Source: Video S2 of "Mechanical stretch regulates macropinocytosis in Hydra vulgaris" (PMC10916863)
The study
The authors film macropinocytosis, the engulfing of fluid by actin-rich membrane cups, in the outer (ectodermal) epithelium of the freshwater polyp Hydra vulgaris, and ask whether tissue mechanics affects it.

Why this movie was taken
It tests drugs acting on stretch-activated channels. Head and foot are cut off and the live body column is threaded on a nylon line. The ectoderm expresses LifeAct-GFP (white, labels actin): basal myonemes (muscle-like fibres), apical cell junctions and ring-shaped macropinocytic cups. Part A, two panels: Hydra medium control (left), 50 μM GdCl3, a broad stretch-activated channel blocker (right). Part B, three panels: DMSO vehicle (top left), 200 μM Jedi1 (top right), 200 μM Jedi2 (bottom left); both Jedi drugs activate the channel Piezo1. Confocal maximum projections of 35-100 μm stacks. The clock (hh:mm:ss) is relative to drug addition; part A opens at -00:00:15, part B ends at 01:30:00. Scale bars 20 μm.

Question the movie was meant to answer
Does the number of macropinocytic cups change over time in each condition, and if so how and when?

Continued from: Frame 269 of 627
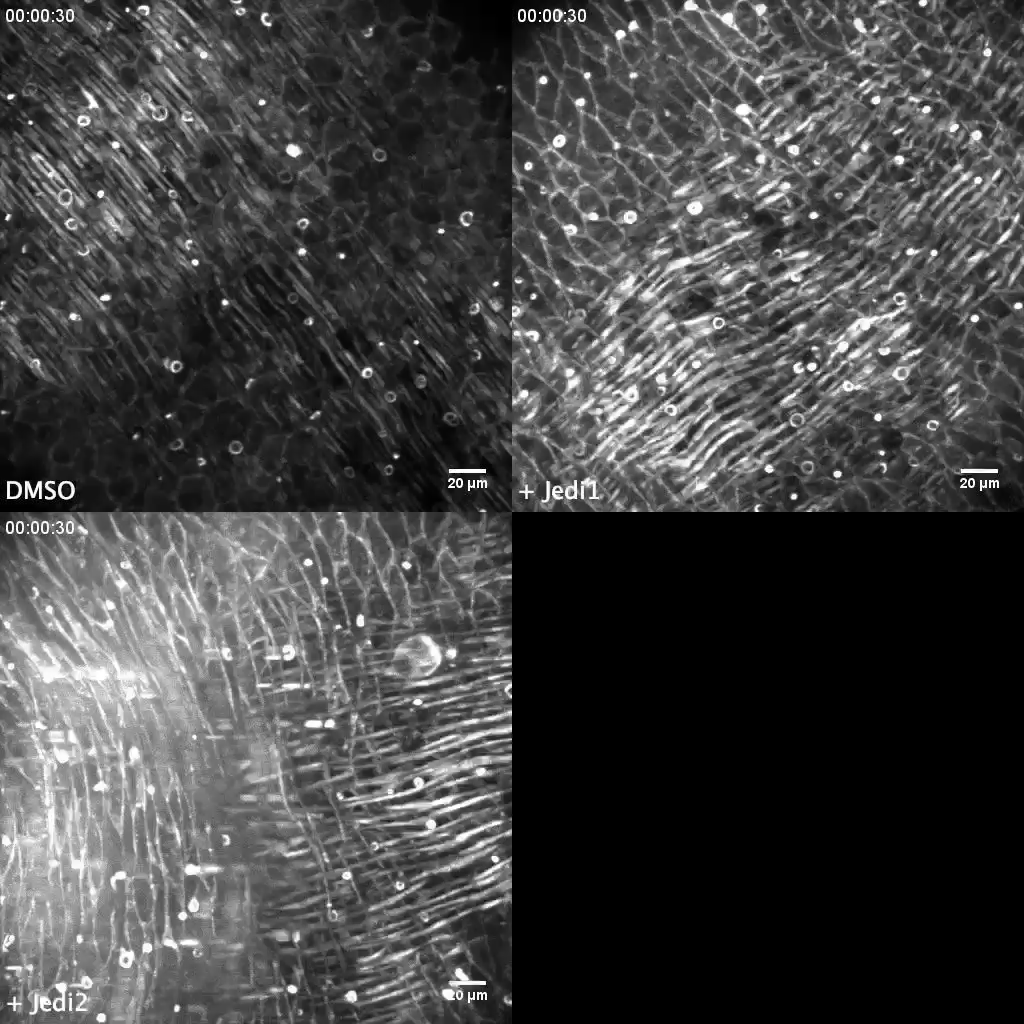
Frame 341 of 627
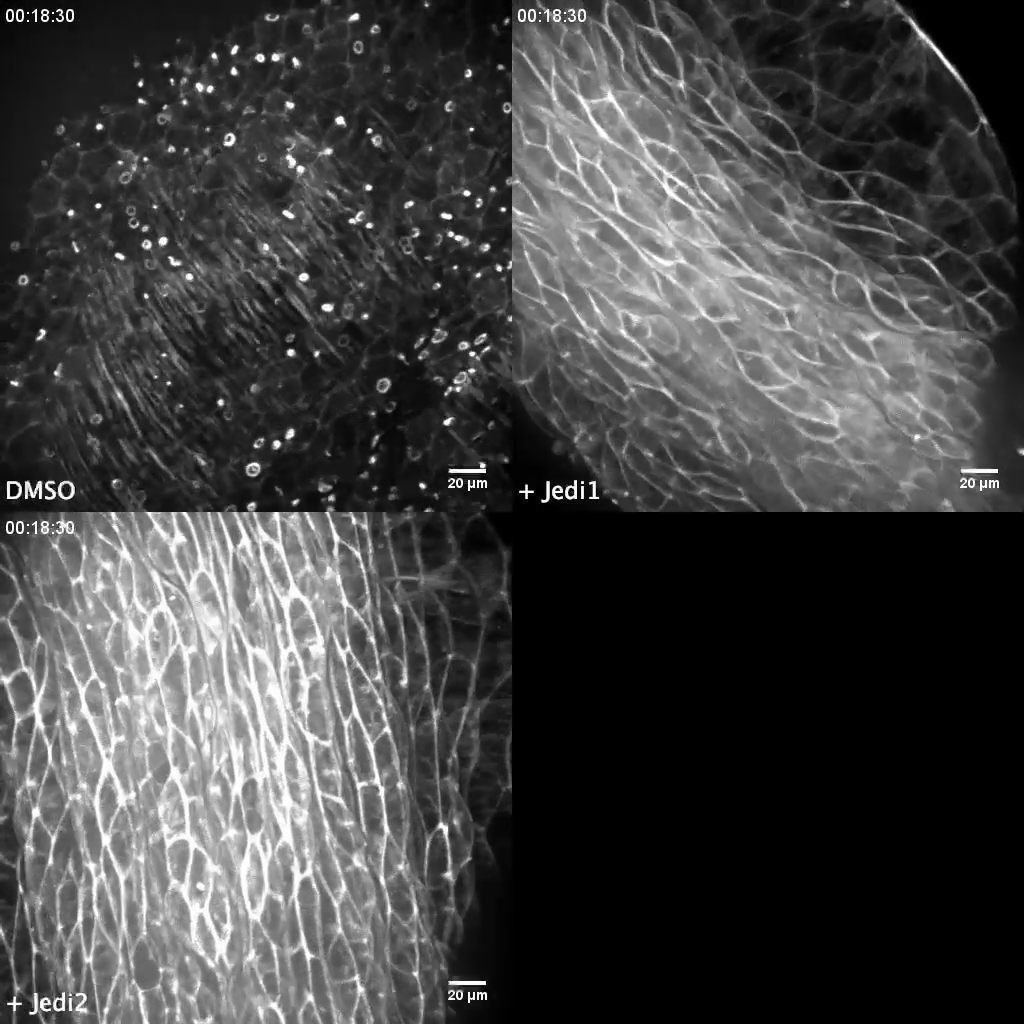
Both Jedi-treated ectoderms have almost stopped macropinocytosis while the DMSO tissue has increased it. Cups remain plentiful in both Jedi tissues until about 7:00. Jedi2 then loses most of them by 8:00, whereas Jedi1 declines more gradually to near zero at 9:30; only a handful of spots remain at 18:30. As Jedi1 empties, compact spots outnumber open rings, as expected if initiation stops and existing cups finish. Jedi2's loss within about a minute looks faster than ordinary turnover, so cups may also collapse early, although haze there hides some. DMSO cells reached about 120 and now carry roughly 100, so the vehicle is not responsible.

The loss coincides with a large change in shape. Bright myonemes leave the Jedi projections and, from 6:30 to 7:30, free edges of each column enter the field, leaving a narrow strip of cells elongated across the former fibre direction. The columns have probably contracted strongly toward short discs, with some rolling. Junctions become sharp by 18:30, so missed surface is an unlikely explanation for the persistent absence. In other cells, both Jedi drugs activate mouse Piezo1 and admit calcium (PMC5880808). Calcium could drive the contraction and suppress cups, but it is not measured here. Part A's control kept cups through brief contractions, so contraction alone seems insufficient.

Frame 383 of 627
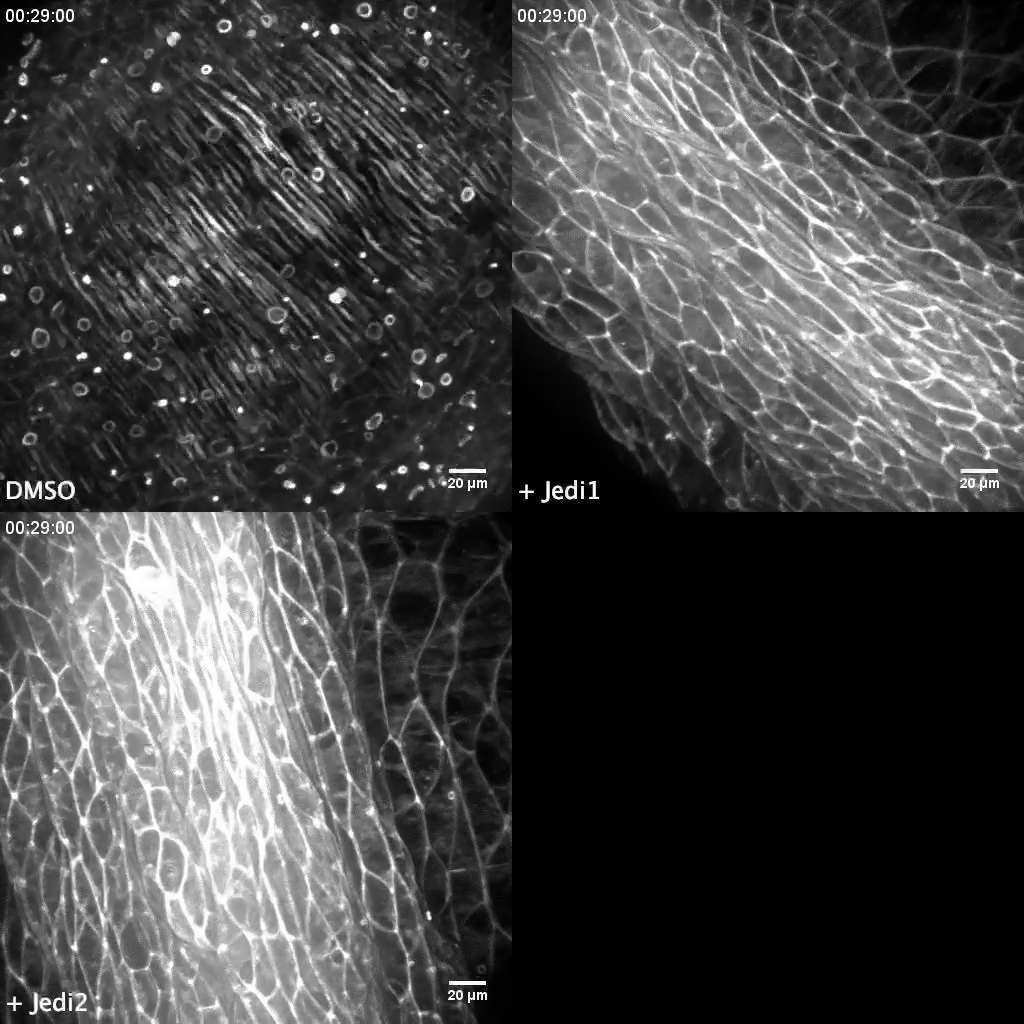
Piezo1 activation continues to hold macropinocytosis nearly silent, about twenty minutes after the cups disappeared, while the vehicle-treated ectoderm keeps drinking. The Jedi1 tissue shows almost no rings and the Jedi2 tissue only a few small rings and spots, too few to call a recovery. DMSO cells still carry roughly 80-90 cups. The modest drop from 100 coincides with a shift in view that brings more myonemes into the projection. More of those cups are open rings, some 8-9 μm wide, perhaps broader cups or simply ones seen face-on.

The Jedi1 column slides nearly 80 μm between 23:00 and 23:30, exposing neighbouring cells, and these lack cups too, so the loss is not confined to one patch. Junctions stay continuous, arguing against gross tissue breakdown. Faint myonemes remain beside the Jedi2 column's main strip, running across the long axis of the cells. That supports sustained contraction, leaving channel signalling and altered tension as inseparable explanations.

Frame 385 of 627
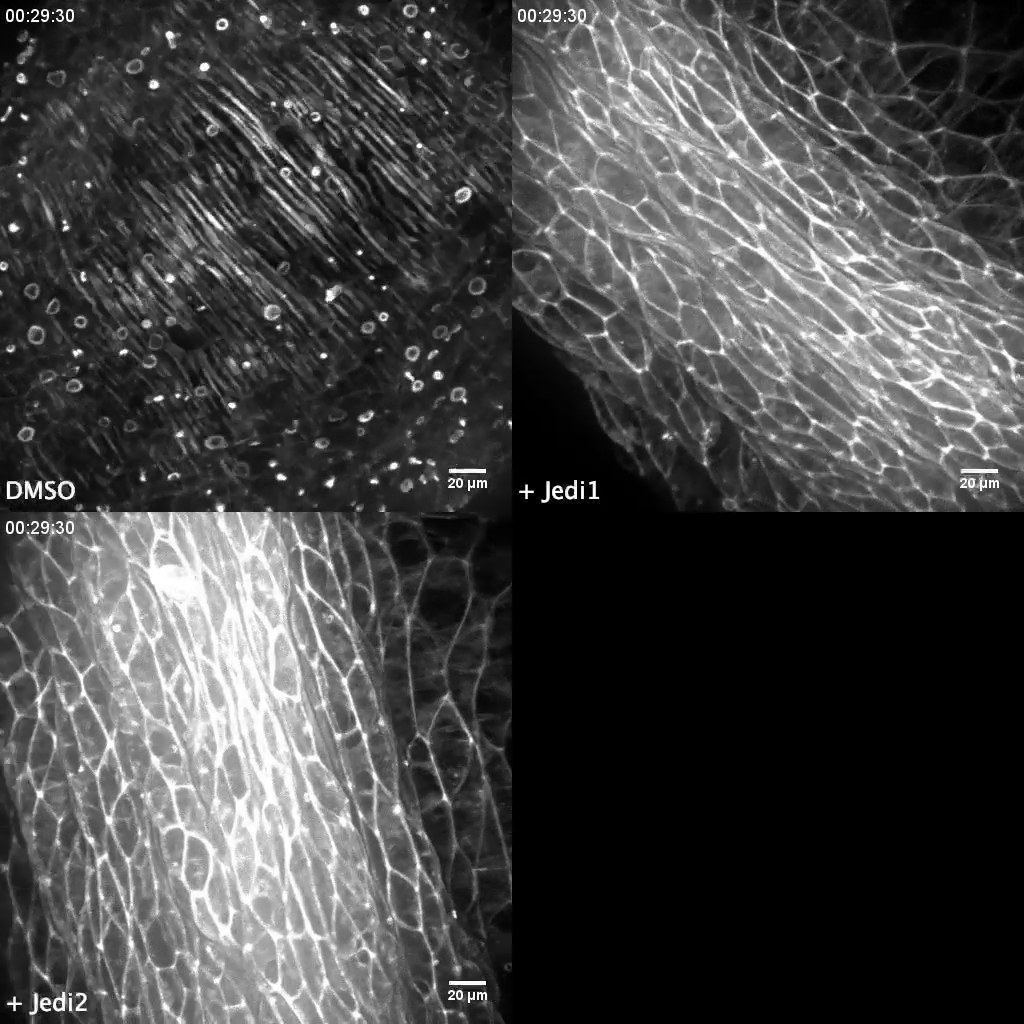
The Jedi2-treated ectoderm slides about 14 μm as a nearly rigid sheet over these 30 seconds, while all three tissues keep their cup activity. Its cells retain their neighbours and elongated shapes, so they did not visibly contract here. The shift runs roughly along the faint myonemes, so shortening or relaxation elsewhere along the body axis probably pulled this patch, although slippage on the nylon line would look the same.

Piezo1 activation has not silenced every cup: one small faint ring in the Jedi2 tissue becomes a brighter compact spot while moving with its cell, as a closing cup might. A single event is not recovery, and Jedi1 cells remain almost still and nearly cup-free.

DMSO cells still carry roughly 80-90 cups. Many rings are recognisable in both frames, as expected if most cups last a minute or more.

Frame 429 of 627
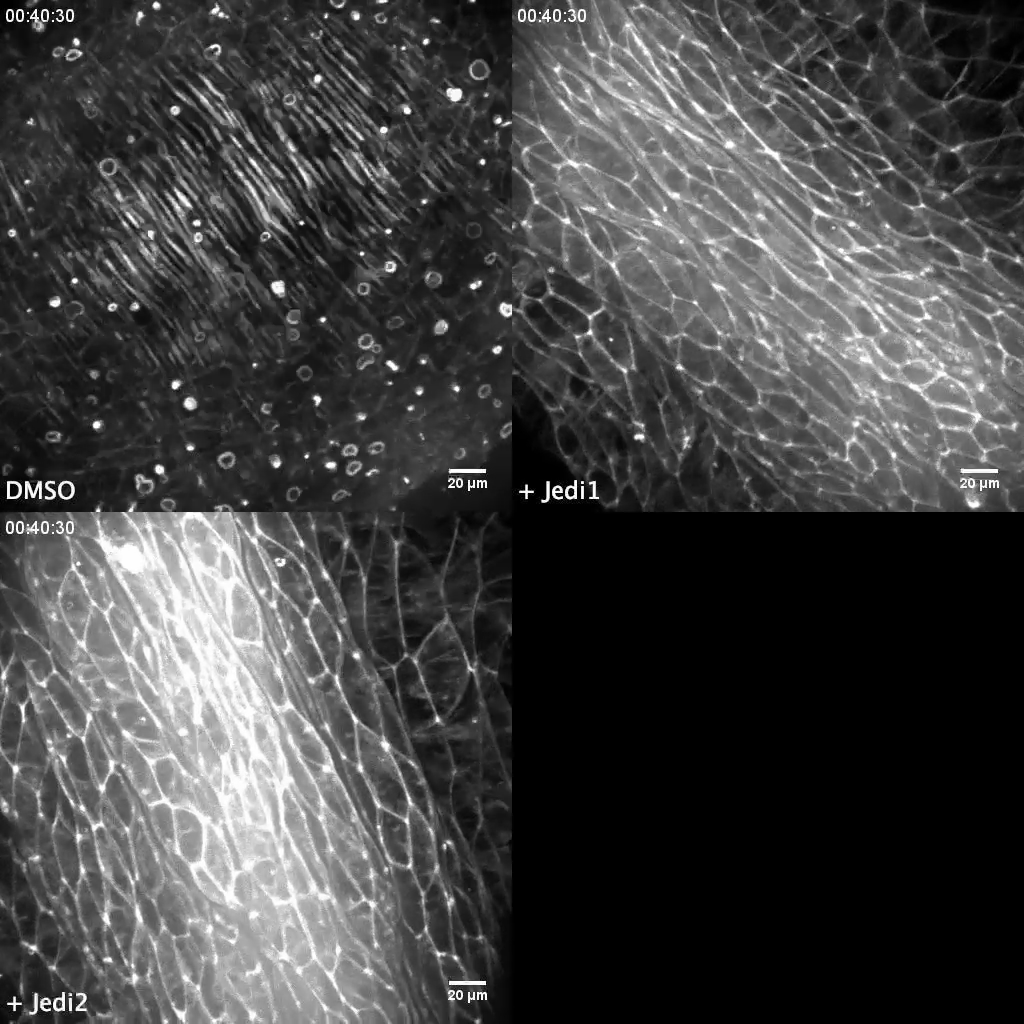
Piezo1 activation keeps macropinocytosis low rather than destroying the ability to do it. Jedi2-treated cells make occasional isolated rings, including a crisp one about 5 μm wide at 40:30, so at least some can still assemble a cup. These remain too scattered to call a recovery. Jedi1 cells stay almost free of recognisable cups, though finely speckled actin now appears over part of the sheet. That could be small abortive protrusions, cortical remodelling or early stress.

The DMSO tissue holds roughly 80 cups, with rings and compact spots mixed. Its myonemes stay almost in place while most cups are replaced within about two minutes, so this plateau reflects continual initiation balanced by closure and disassembly.

Both Jedi tissues drift and tilt slowly, and more cells enter view at the Jedi1 margin, also without obvious cups. Cells mostly keep their elongated shapes and continuous junctions, so persistent contraction still accompanies the suppression, and the two causes cannot be separated here.

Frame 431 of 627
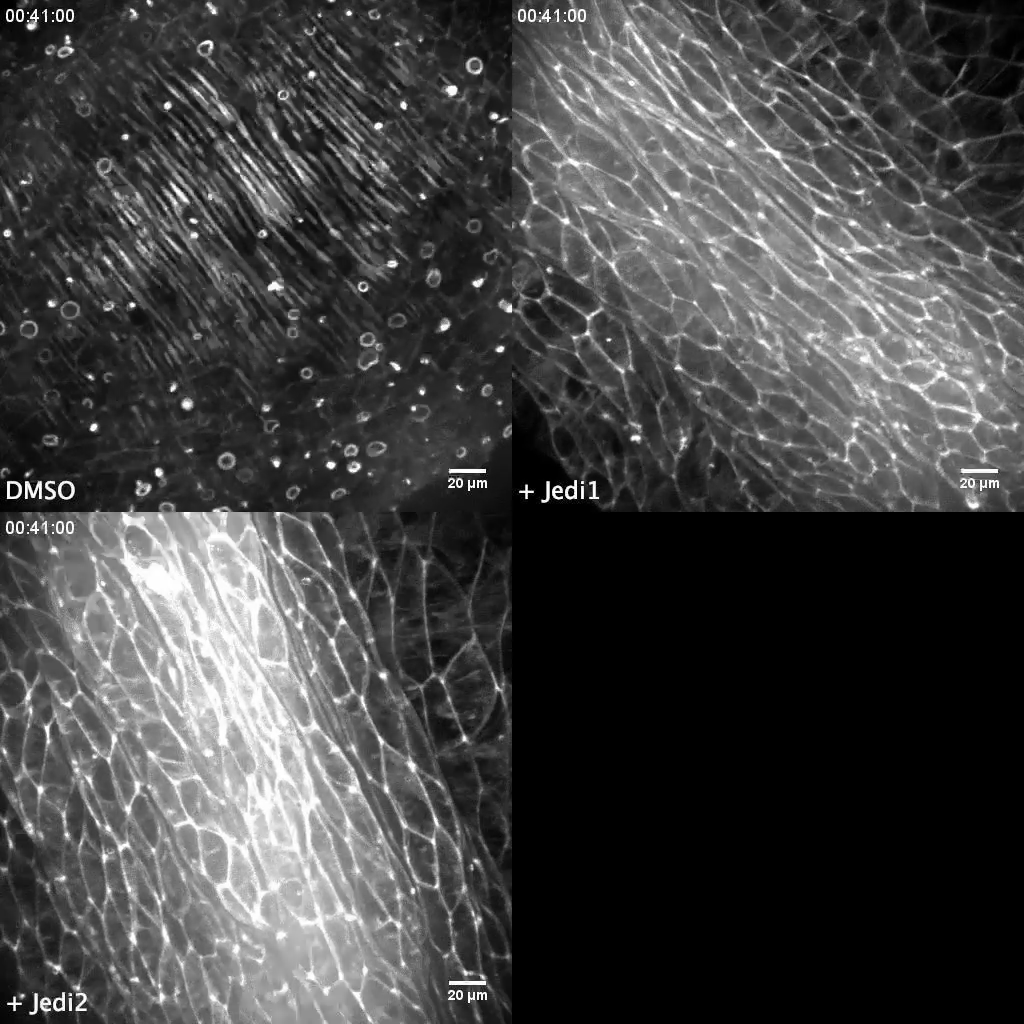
The Jedi2-treated ectoderm is carried about 17-19 μm in 30 seconds as a coherent sheet, and cup formation does not resume. Cells keep their neighbours and elongated shapes, and junctions across the patch move by similar amounts. Local contraction is therefore unlikely to be the source; shortening, relaxation or bending elsewhere in the column probably pulled it, or it slipped on the line. The movement runs oblique to the faint myonemes, so simple shortening along the fibres fits less well than in the earlier slide.

The isolated ring I noted travels with its cell and looks fainter. Because the tissue was sliding, movement during the stack could dim it as easily as closure or actin disassembly, so its fate is undecided. Fluid uptake itself is not shown. Cells newly exposed at the trailing edge also lack obvious cups.

DMSO cells still hold roughly 80 cups: many persist, some bright spots shrink, and clear open rings appear beside the myonemes. Jedi1 cells barely change; their actin speckles persist without becoming rings.

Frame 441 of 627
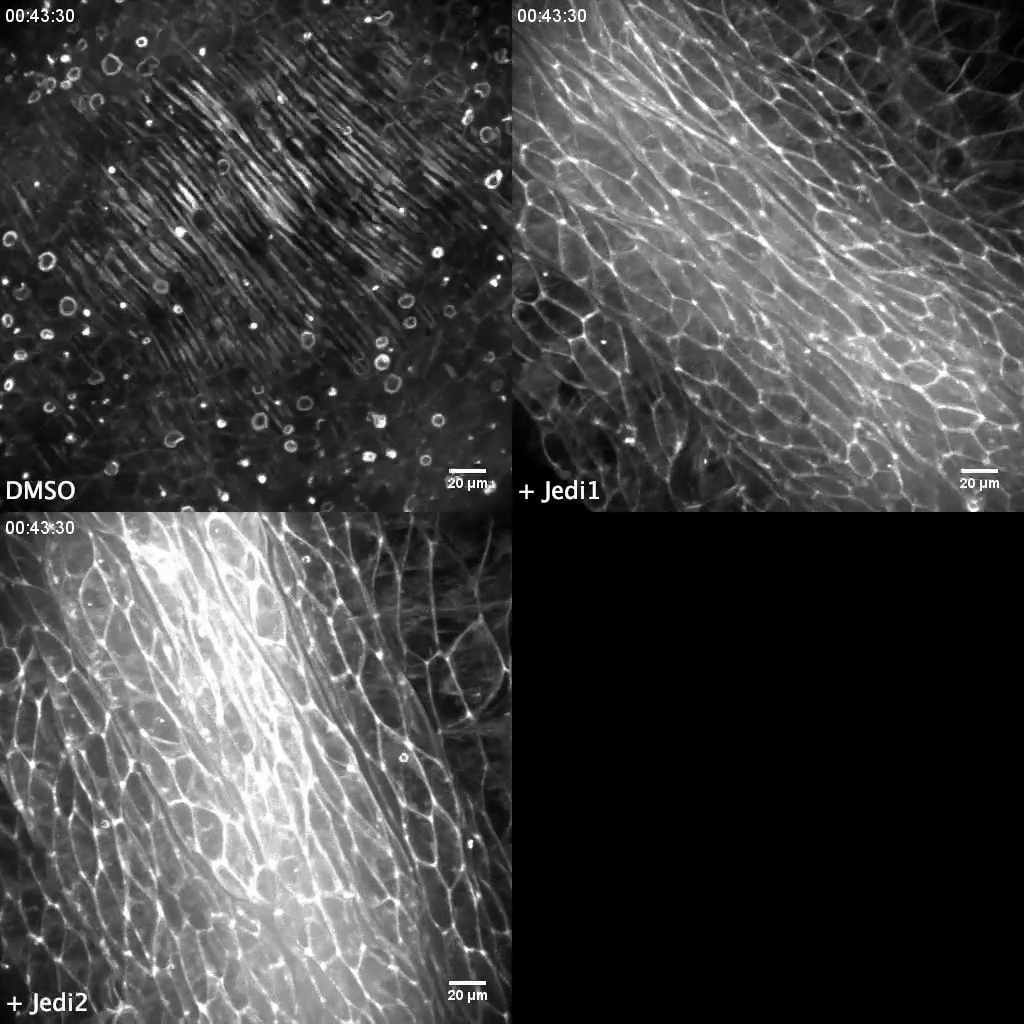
The vehicle-treated ectoderm sustains rapid macropinocytosis while both Piezo1-activated tissues stay suppressed. DMSO cells still carry roughly 80 cups. One open ring, 8-10 μm wide at 41:30, is a compact bright spot on the same patch by 42:30; another first appears around 41:30 and has condensed by 43:30. That ring-to-spot sequence is expected if the rim constricts and closes, though sealing and fluid uptake are not shown. Cup lifetimes vary: two adjacent rings last the whole 2.5 minutes, the lower narrowing and brightening.

Jedi2-treated cells show a few scattered rings of 4-5 μm. The isolated ring I followed earlier brightens again after the slide and remains open through 43:30, so it has lasted at least three minutes and its dimming was not closure. Some DMSO rings last as long, so this persistence alone does not show that Jedi2 slows cup progress; rare initiation is the clearer defect. Jedi1 cells remain nearly cup-free, and their actin speckles look reduced in places, favouring transient cortical remodelling over progressive damage.

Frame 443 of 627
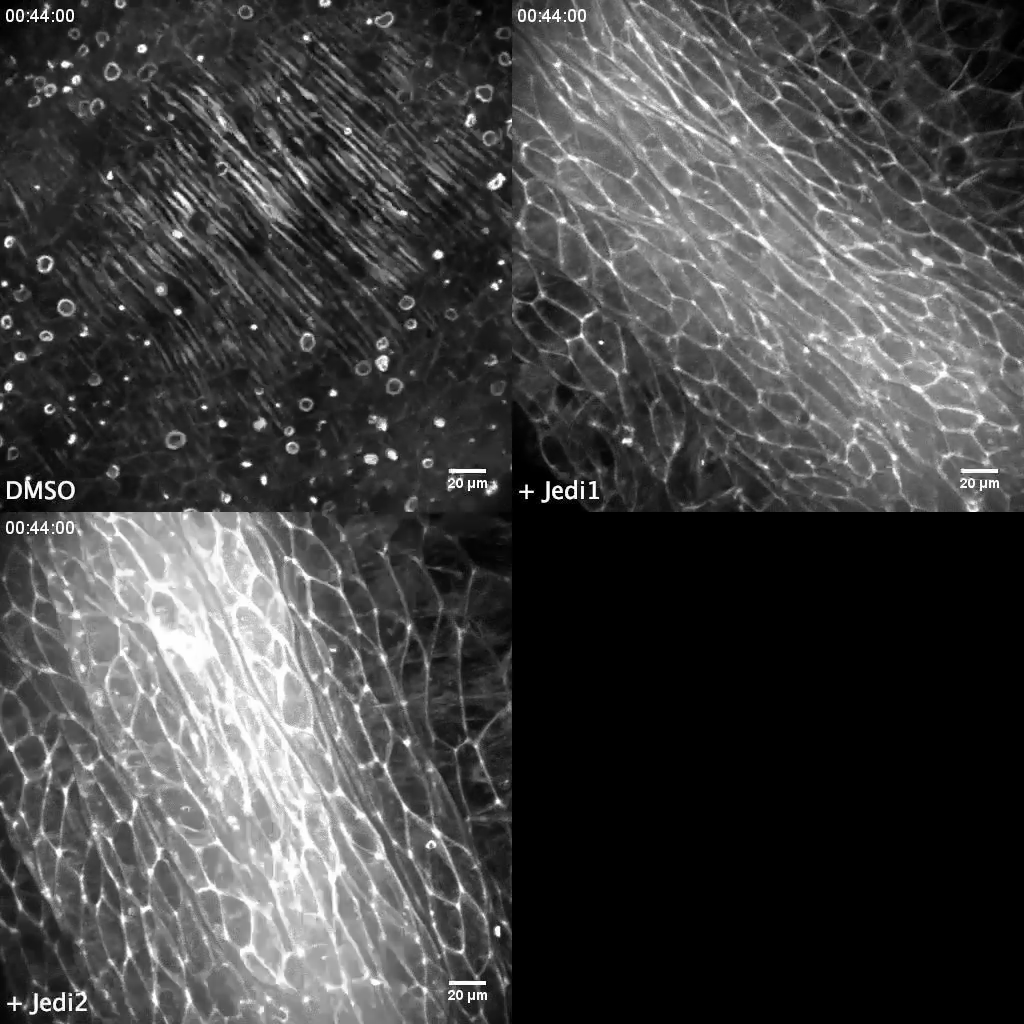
The Jedi2-treated ectoderm is carried about 48 μm in 30 seconds, far more than in its earlier slides, without resuming cup formation. Its cells move together, keeping their neighbours and elongated outlines, so something outside this patch moved it. The displacement runs mostly along the cells' long axes, across the faint myonemes. Simple shortening along those fibres therefore explains it poorly; the column probably rolled around the nylon line or bent after contraction elsewhere.

At least two isolated rings travel with their cells. The brighter one remains recognisable, extending its long persistence, but motion during the stack distorts it, so its stage cannot be judged. Cells newly exposed at the trailing edge lack obvious cups, strengthening the case that suppression is widespread.

DMSO cells still hold about 80 cups over nearly stationary myonemes. Many rings persist, while a few shrink or condense into bright spots within the interval, as expected of closure. Jedi1 cells remain almost still and nearly cup-free.

